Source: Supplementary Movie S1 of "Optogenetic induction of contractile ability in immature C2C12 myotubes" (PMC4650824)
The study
The authors make cultured C2C12 mouse myoblasts express the light-gated channel ChRGR (a channelrhodopsin) fused to Venus, let them fuse into multinucleated myotubes, and test whether hours of rhythmic light pulses ("optical stimulation training") affect sarcomere assembly, membrane properties and contractility.

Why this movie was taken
It is the untrained condition, to be compared with a companion movie of trained myotubes. The culture had about 7–10 days in differentiation medium and no light training; during filming it receives cyan test flashes (100 ms, 1 Hz). Single panel: phase contrast (grey) overlaid with Venus fluorescence (green), which marks cells expressing ChRGR, with variable brightness; it does not report calcium or voltage. Non-green cells are not expected to be light-sensitive. The methods give a 20× objective and a CCD camera at 7.5 frames/s; whether the file keeps that rate is not stated. No clock, scale bar or flash marker is visible in the frames supplied.

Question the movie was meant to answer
Do untrained myotubes, green or not, move or change shape when light pulses are given, and if so which ones and when?

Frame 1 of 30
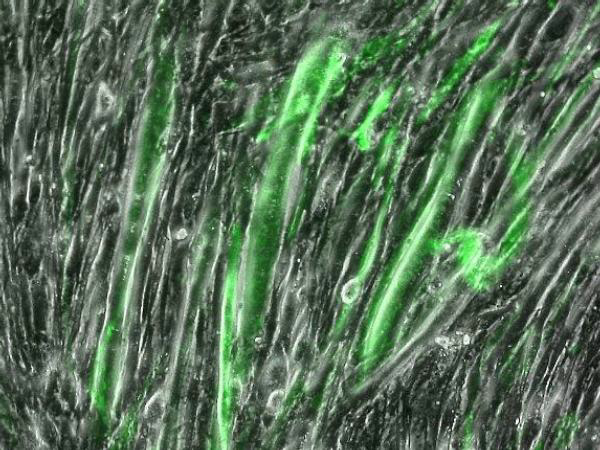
The culture is a sheet of C2C12 muscle cells, many of them fused end to end into long myotubes lying roughly parallel, as myoblasts tend to do when they align before fusion. Venus identifies the cells that carry ChRGR: several broad, elongated myotubes, some thinner ones, and one sharply bent cell lying against a straight myotube. Its uneven brightness reports how much channel protein, and how thick a cell, lies in the light path, not excitation. Most of the surrounding cells lack visible Venus; they are probably a mixture of myotubes and unfused myoblasts.

In a competent myotube, a flash should open ChRGR, let cations in and depolarize the membrane. In muscle generally, the voltage sensor Cav1.1 then triggers calcium release through RyR1, and calcium binding to troponin lets myosin pull on actin. Shortening therefore needs every link, including assembled sarcomeres, which light training is proposed to promote and this culture has not had.

The myotubes look extended and attached, with only scattered rounded cells, but no striations are resolved, so sarcomere maturity stays open. One frame cannot show whether any cell is twitching. The test is whether Venus-positive cells shorten rhythmically; unlabelled neighbours could also move, either spontaneously or because they are pulled.

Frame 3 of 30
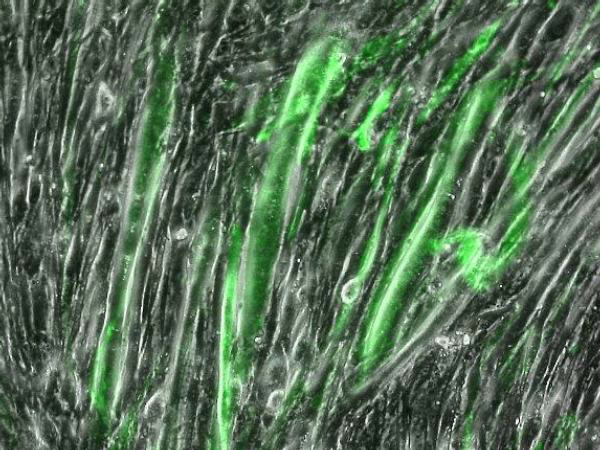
The myotubes hold their length and position over this interval. The broad Venus-positive tubes, the bent cell beside the straight one and their unlabelled neighbours keep the same outlines, with only fine texture flicker that is no larger than between adjacent frames. No cell visibly shortens, and none is dragged by a contracting neighbour.

This does not yet show that the ChRGR cells fail to respond. If the file keeps 7.5 frames per second, only about a quarter of a second has passed, so at 1 Hz a flash may not have fallen within it, and no flash marker is visible. Twitches in cultured myotubes generally develop within a few hundred milliseconds of excitation, so the useful comparison is over at least one full second, about eight frames. For now, the cells are simply at mechanical rest, which also means no spontaneous twitching is visible here.

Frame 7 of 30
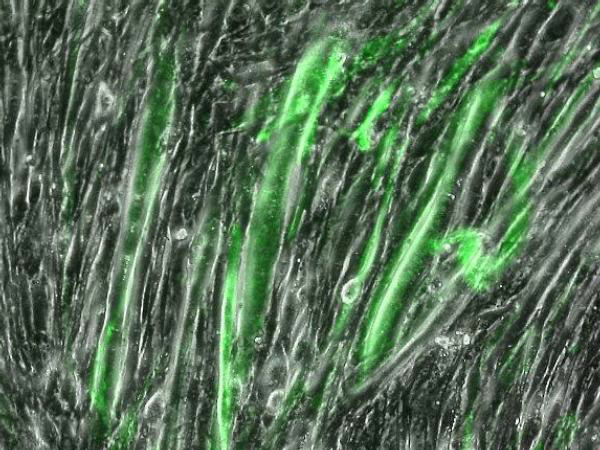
The myotubes remain mechanically quiet, and this is still unstimulated rest. The phase-contrast edges of the broad tubes, the granules and small bright bodies beside them and the unlabelled neighbours all stay within the resting fluctuation, with no direction along any cell's axis. The unchanging Venus outline adds nothing here, because the Venus layer is a single still image laid over the phase contrast; only phase-contrast structures can report movement.

If the file keeps 7.5 frames per second, about 0.8 s has passed, but no frame so far has the brightening of the field that stimulating light would be expected to cause. The ChRGR channels have therefore probably not been opened yet. The stillness shows only that these cells do not twitch spontaneously over this interval; it says nothing yet about whether depolarization, calcium release or the sarcomeres would carry a response.

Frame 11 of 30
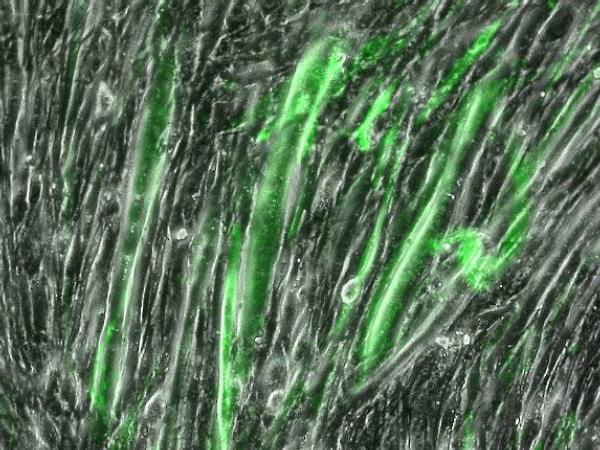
The myotubes are still at mechanical rest, but the first light is probably just reaching them. Through frame 10 the field keeps its resting brightness; in frame 11 all of it, labelled or not, brightens by about 1%, as expected if a flash began near the end of this exposure. The tube edges, granules and unlabelled neighbours have not moved beyond their resting fluctuation.

This makes the preceding 1.3 s, at 7.5 frames per second, an unstimulated baseline rather than a failed response, so it says nothing about a block in excitation or contraction. Brightly and weakly labelled tubes are equally still because neither had been lit. If the light has just come on, ChRGR should be opening now and the membrane starting to depolarize, but calcium release and cross-bridge force lag behind, so even a competent myotube would not be expected to have shortened visibly yet.

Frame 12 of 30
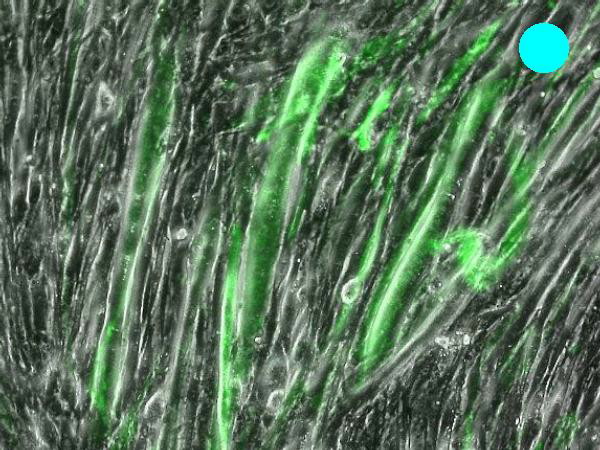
The ChRGR cells are receiving light and some of them have begun to contract very weakly. An added disc marks the flash, and the field itself brightens by about 3%, so the light is real. Near one end of the straight Venus-positive tube, the two edges move apart, as a muscle cell thickens where it shortens. A weakly labelled tube in the middle of the culture and the broad tube beside it also start to shift, by amounts too small to notice by eye but well above their resting fluctuation. The unlabelled sheet away from these tubes does not move.

The light probably began late in the previous frame, so force appears within one to two tenths of a second at 7.5 frames per second. That is fast enough for excitation-contraction coupling, though depolarization and calcium are not measured. The brightly labelled bent cell shows no clear response.

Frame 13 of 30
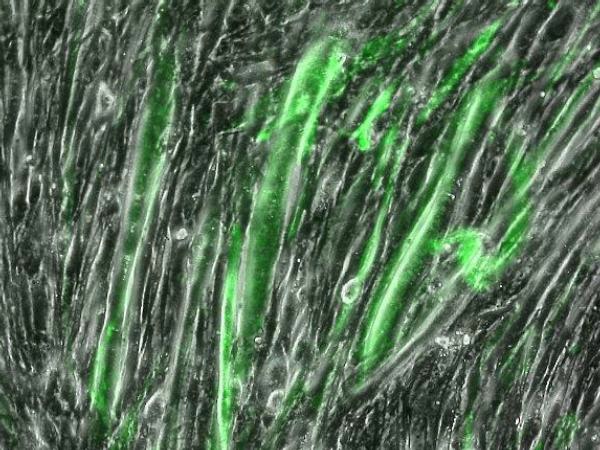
The weak light-evoked twitch is now near its peak, although the flash is over: the marker is gone and the field is back to its resting brightness, so the movement is not an effect of the light on the image. At one end of the straight Venus-positive tube the edges have spread by about 1% of the tube's width. In the weakly labelled tube, neighbouring segments move toward each other along the axis by less than half a percent of the distance between them, which is shortening. The broad tube's flank and a small bright body near its far end also converge.

The rest of the straight tube, the bent cell and the unlabelled sheet stay still. The response is thus local and tiny, but it shows that at least some labelled cells here carry light all the way to force. ChRGR should be closing while calcium already released keeps the cross-bridges active, the usual reason muscle force outlasts its trigger.

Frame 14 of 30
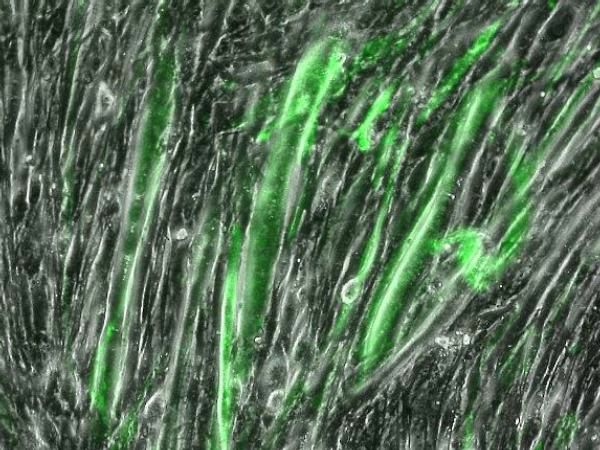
The weak twitch is still close to its peak but beginning to ease. The edges near one end of the straight Venus-positive tube remain spread, though less than a frame ago, while the weakly labelled tube and the broad tube still hold their shortened position. A small rounded cell lying beside the weakly labelled tube is displaced slightly toward it, as if pulled.

If the file keeps 7.5 frames per second, this is roughly a quarter to a third of a second after the light began, a plausible time for a slow twitch in a cultured myotube to turn toward relaxation. The different timing along and between tubes suggests that individual segments contract independently rather than the culture shifting as one. The bent cell, the far part of the straight tube and the unlabelled sheet do not take part. Immature sarcomeres could explain such small movement, but so could weak calcium release or force held nearly isometric by the cells' attachments.

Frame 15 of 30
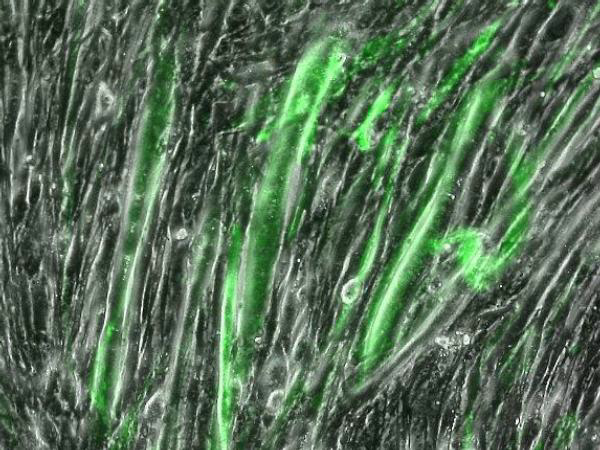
The ChRGR myotubes are relaxing. About 0.4 s after the flash, at 7.5 frames per second, the movement has fallen to roughly half of its peak: the edges of the straight Venus-positive tube have nearly closed again, whereas the weakly labelled tube is still clearly displaced. That slower recovery could reflect slower calcium reuptake, slower cross-bridge release or softer elastic recoil; the movie cannot tell them apart.

A rise during the flash followed by re-lengthening is what a twitch does, and slow drift of the culture would not reverse like this. The rounded cell lying against a thin labelled myotube is not tugged, and the bent cell and unlabelled sheet remain still, so not every labelled cell contributes. One flash cannot yet show that the response is reproducible; the next is needed for that.

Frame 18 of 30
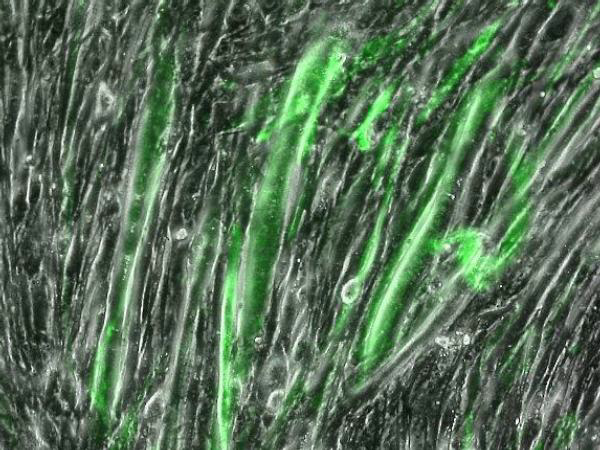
The myotubes have almost fully relaxed in the dark part of the stimulation cycle. About 0.8 s after the flash, at 7.5 frames per second, the straight Venus-positive tube and the weakly labelled tube are back close to their starting positions; only a small bright body beside the broad tube still lags. No second movement arises without light, in labelled or unlabelled cells.

That order, movement after light and recovery without it, argues that the twitch was triggered by the flash rather than spontaneous. Near-complete return also suggests that calcium is largely cleared and the elastic parts of the cell and its attachments have recoiled, although neither is measured. By now ChRGR should have closed, so the next flash should meet nearly rested cells, a fair repeat of the test.

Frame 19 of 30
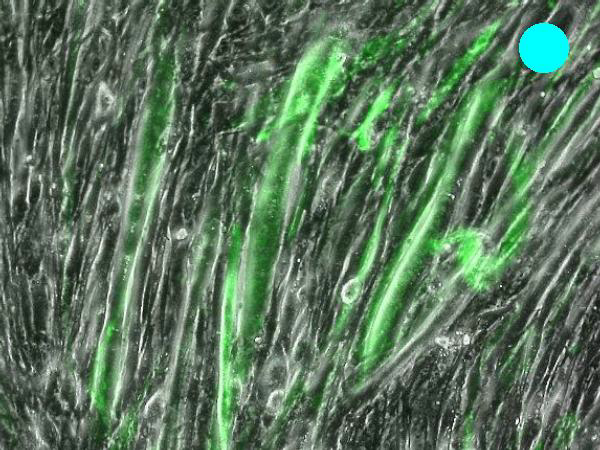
The ChRGR myotubes are receiving a second flash and have barely begun to respond. The flash marker has returned seven frames after the last one and the whole field brightens by nearly 5%, more than at the first flash, whose light was apparently split between two exposures. Allowing for that split, the spacing is close to the 1 Hz schedule at 7.5 frames per second.

The tubes that twitched before, the straight tube, the broad tube and the weakly labelled one, show only a slight movement here, less than in the first marked frame. That is expected if this pulse falls wholly within one frame: ChRGR is opening now, but calcium release and force lag behind the light. The unlabelled neighbours remain still. The next two or three frames will show whether the same segments contract again.

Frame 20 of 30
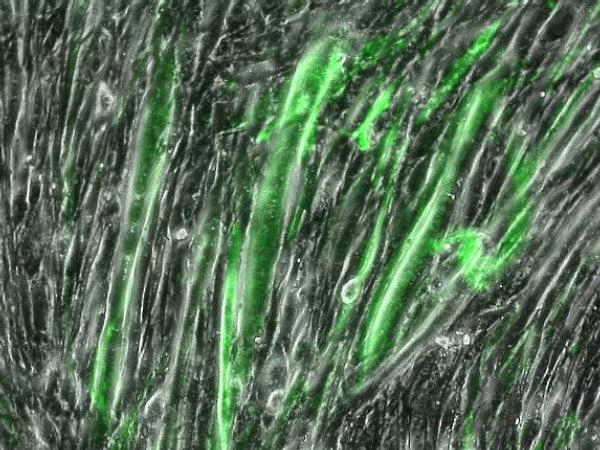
The same ChRGR myotubes are twitching again. The flash marker is gone and the field is back to resting brightness, yet the edges near one end of the straight Venus-positive tube have spread once more, and the weakly labelled tube and the broad tube's flank shift in the same directions as after the first flash. The movement is again only about 1% of a tube's width and easy to miss by eye.

Repeating the same local pattern makes chance movement or drift unlikely: particular segments of labelled cells respond to light. The second response is about as large as the first, so one preceding twitch has neither exhausted nor clearly strengthened it. The bent cell, the far part of the straight tube and the unlabelled sheet are again still, so excitation or contractile strength probably differs among cells and along them.

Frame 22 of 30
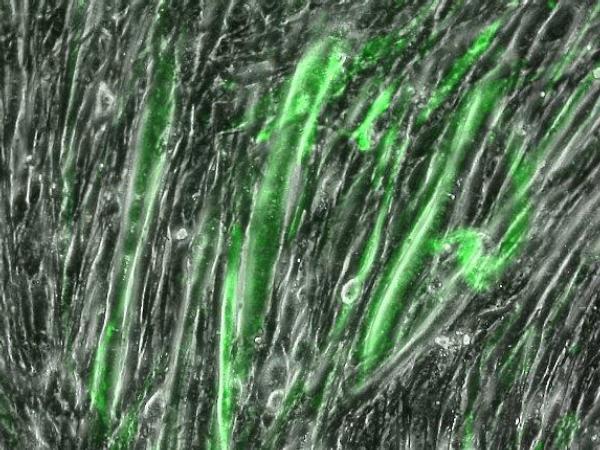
The ChRGR myotubes reached a second weak peak one frame ago and are now relaxing, so the response to light repeats. In frame 21 the straight tube's spread end, the weakly labelled tube and the broad tube were displaced about as far as after the first flash; by frame 22, about 0.4 s after the marker appeared, the movement has fallen to roughly 70% of that.

Two matching twitches show that the light is strong enough to trigger at least some of these untrained labelled cells, and that they have some working contractile machinery. What is weak is the mechanical output. Immature sarcomeres are a plausible reason, but small depolarization, poor calcium release or stiff attachments would look alike. The rounded cell against the thin labelled tube is not tugged, and the bent cell and unlabelled sheet remain still.

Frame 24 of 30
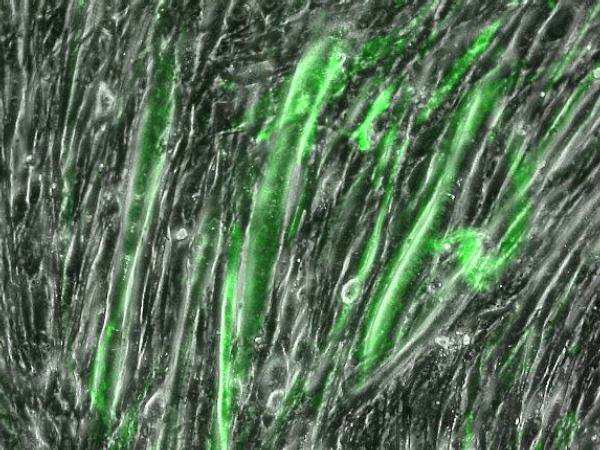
The myotubes are returning to rest after their second twitch. About 0.7 s after the flash marker, at 7.5 frames per second, the edges of the straight Venus-positive tube have closed and the weakly labelled tube has recovered most of its displacement. The unlabelled sheet and the rounded cell against the thin labelled tube stay in place, and no spontaneous twitch appears. ChRGR should be closed by now and released calcium largely cleared, leaving the cells ready for a third flash if the schedule continues.

Because the coupling from light to force works at least weakly here, training would not need to create it; it could strengthen it, through better sarcomeres or through membrane properties such as resting potential or input resistance that let the same channel current depolarize the cell more. Only voltage or calcium measurements, with sarcomere staining, could separate these.

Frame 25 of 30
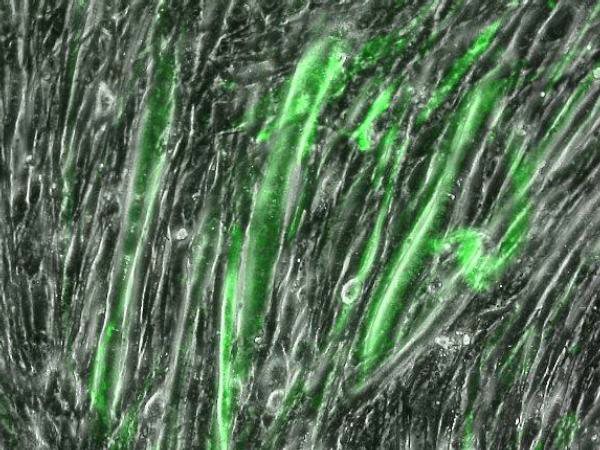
The myotubes have now largely settled after the second twitch. About 0.8 s after the flash marker, at 7.5 frames per second, the straight Venus-positive tube and the weakly labelled tube are close to their starting positions, matching the same dark stage of the first cycle. The bent cell and the unlabelled sheet are still.

The main responding tubes keep nearly the same resting length after two twitches of similar size. If calcium were left over from each pulse and were activating the sarcomeres, they might shorten a little more with every cycle; no clear build-up of this kind is present, although a small bright body beside the broad tube has not returned completely. Membrane voltage and calcium are not measured. In other cells ChRGR shows little desensitization (PMC2944835), which fits a second response as strong as the first.

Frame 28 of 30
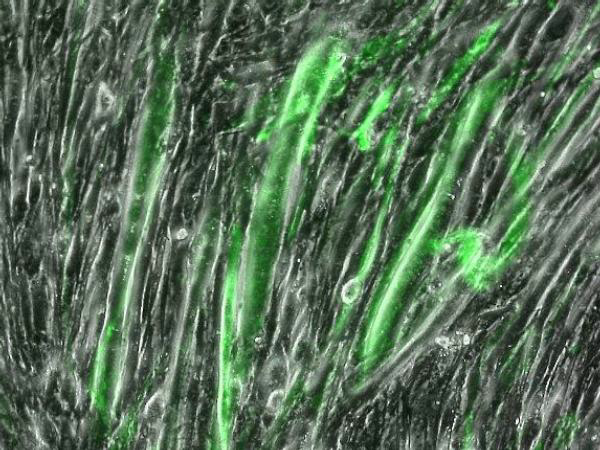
The myotubes are at mechanical rest because the light has not returned. Neither the flash marker nor the brightening of the field that accompanied both earlier flashes appears in frames 26 to 28, where the next 1 Hz pulse was due, so this pause cannot count as a failed response. The straight Venus-positive tube's edges, the weakly labelled tube, the bent cell and the unlabelled neighbours show no new coordinated movement.

The pause serves as an internal control. The tubes twitched weakly after each of two flashes and do not twitch when the expected third is missing, so the contractions follow the light rather than an internal rhythm started by it. The missing pulse most likely means that the train ended after two flashes; the spacing of those two still fits 1 Hz at 7.5 frames per second.

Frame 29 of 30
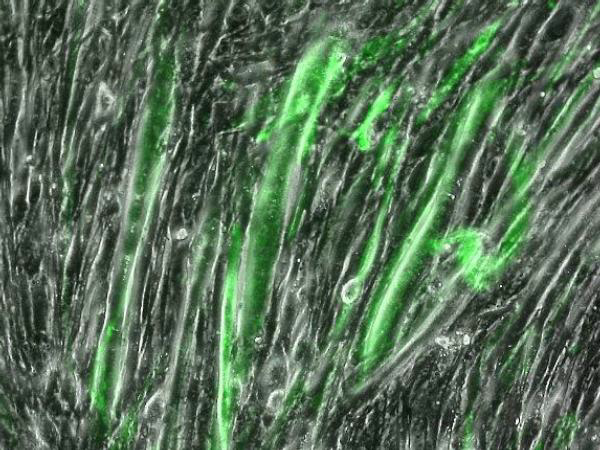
The myotubes did not visibly change. More than a second after the last flash, the straight Venus-positive tube, the weakly labelled tube and the broad tube stay relaxed, the bent cell keeps its folds, and the unlabelled neighbours are equally still. No flash marker or brightening of the field is present.

This extends the dark control: without light, the cells that twitched weakly before show neither a delayed contraction nor a spontaneous one. It also means that the slight displacement remaining around a few cells is not a fresh response. It may be incomplete recoil or slow drift, and is too close to the resting fluctuation to interpret further.

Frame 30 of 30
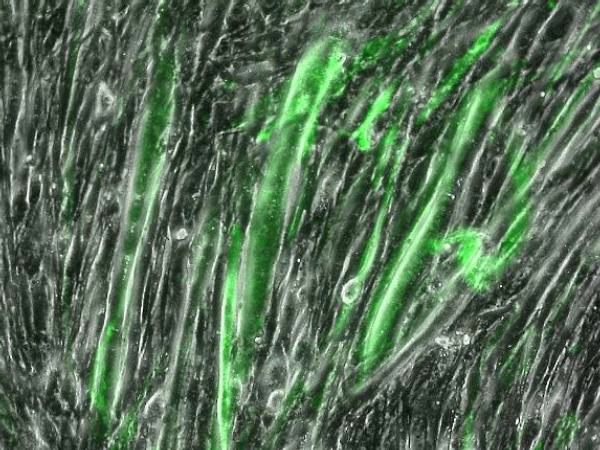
The myotubes end at rest. The straight Venus-positive tube and the weakly labelled tube are back at their starting positions, the bent cell keeps its folds, and no unlabelled neighbour is twitching. At 7.5 frames per second about 3.9 s has been sampled, with two flashes, two weak twitches and a final dark period of more than a second.

For some ChRGR myotubes the pathway from light to shortening therefore works, but its output is very small, about 1% of a tube's width and not obvious by eye. Unlabelled cells should not sense the light; most stay still, and those that shift lie against a responding tube and may be pulled. Immature sarcomeres are a plausible cause of the weakness, but small depolarization, poor calcium release or stiff attachments would look the same. Trained cells, with sarcomere staining and voltage or calcium recordings, would be needed to tell these apart.

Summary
C2C12 myoblasts have fused into long, roughly parallel myotubes, and Venus marks those carrying ChRGR. In a competent labelled tube, light should open the channel and depolarize the membrane. Calcium release would then let myosin pull on actin and shorten the cell. Only the last step could be seen here.

At 7.5 frames per second, a rate the flash spacing supports, the movie covers about 3.9 s. The myotubes rested in the dark through frame 10. A first flash began at the end of frame 11 and was marked in frame 12; a second came in frame 19. Each time the whole field brightened briefly. No light came near frames 5 or 26. After each flash several labelled tubes gave a very weak twitch. It peaked around frames 13–14 and 20–21, after the light was off, fell to about half within one or two more frames, and had largely reversed by frames 18 and 25. Segments of a weakly labelled tube drew together and one end of the straight tube widened by about 1%. The two twitches had the same pattern and similar size. No new movement followed in the dark to frame 30.

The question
To the eye no myotube moves, but measurement shows that some do. The responders are mainly Venus-positive: the broad tube, one end of the straight tube and a weakly labelled tube between them and another labelled tube. The bent cell and the far part of the straight tube gave no clear response. Unlabelled areas away from these tubes were still; some unlabelled or faint cells beside them shifted and may have been pulled. The best evidence is frames 12–15 and 20–22, against the baseline in frames 1–10 and the dark period in frames 25–30. In the companion movie of trained cells the largest movements are roughly five times greater with the same flash timing. The untrained condition is therefore one of weak, local contraction, not none. In another optogenetic myotube system, untrained cells also contract, more slowly than trained ones (PMC10427763). Immature sarcomeres, weak depolarization, poor calcium release and stiff attachments would all look alike, and one field over a few seconds cannot represent all untrained cultures.

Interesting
First, Venus brightness did not predict the response. A weakly labelled tube moved about as much as any, while the bright bent cell and another long labelled tube hardly moved along most of their length. Sarcomere maturity may limit the output more than channel number. Confidence is moderate, because Venus does not show how much channel is in the surface membrane. Alpha-actinin staining of the same cells, with voltage recording, would test this.

Second, contraction was local. One end of the straight tube widened while the rest stayed still. Either only that segment has assembled sarcomeres, or the ends are so well anchored that elsewhere the force is held isometrically. The local pattern repeated after both flashes; its cause is uncertain. Sarcomere staining plus traction force measurement would separate these.

Third, one ChRGR cell is sharply folded beside the straight tube. It may have lost an end attachment and buckled, or be an unusually shaped thin cell. Low confidence, since the bend was present from frame 1. Longer time-lapse with focal adhesion and myosin heavy chain staining would distinguish these.

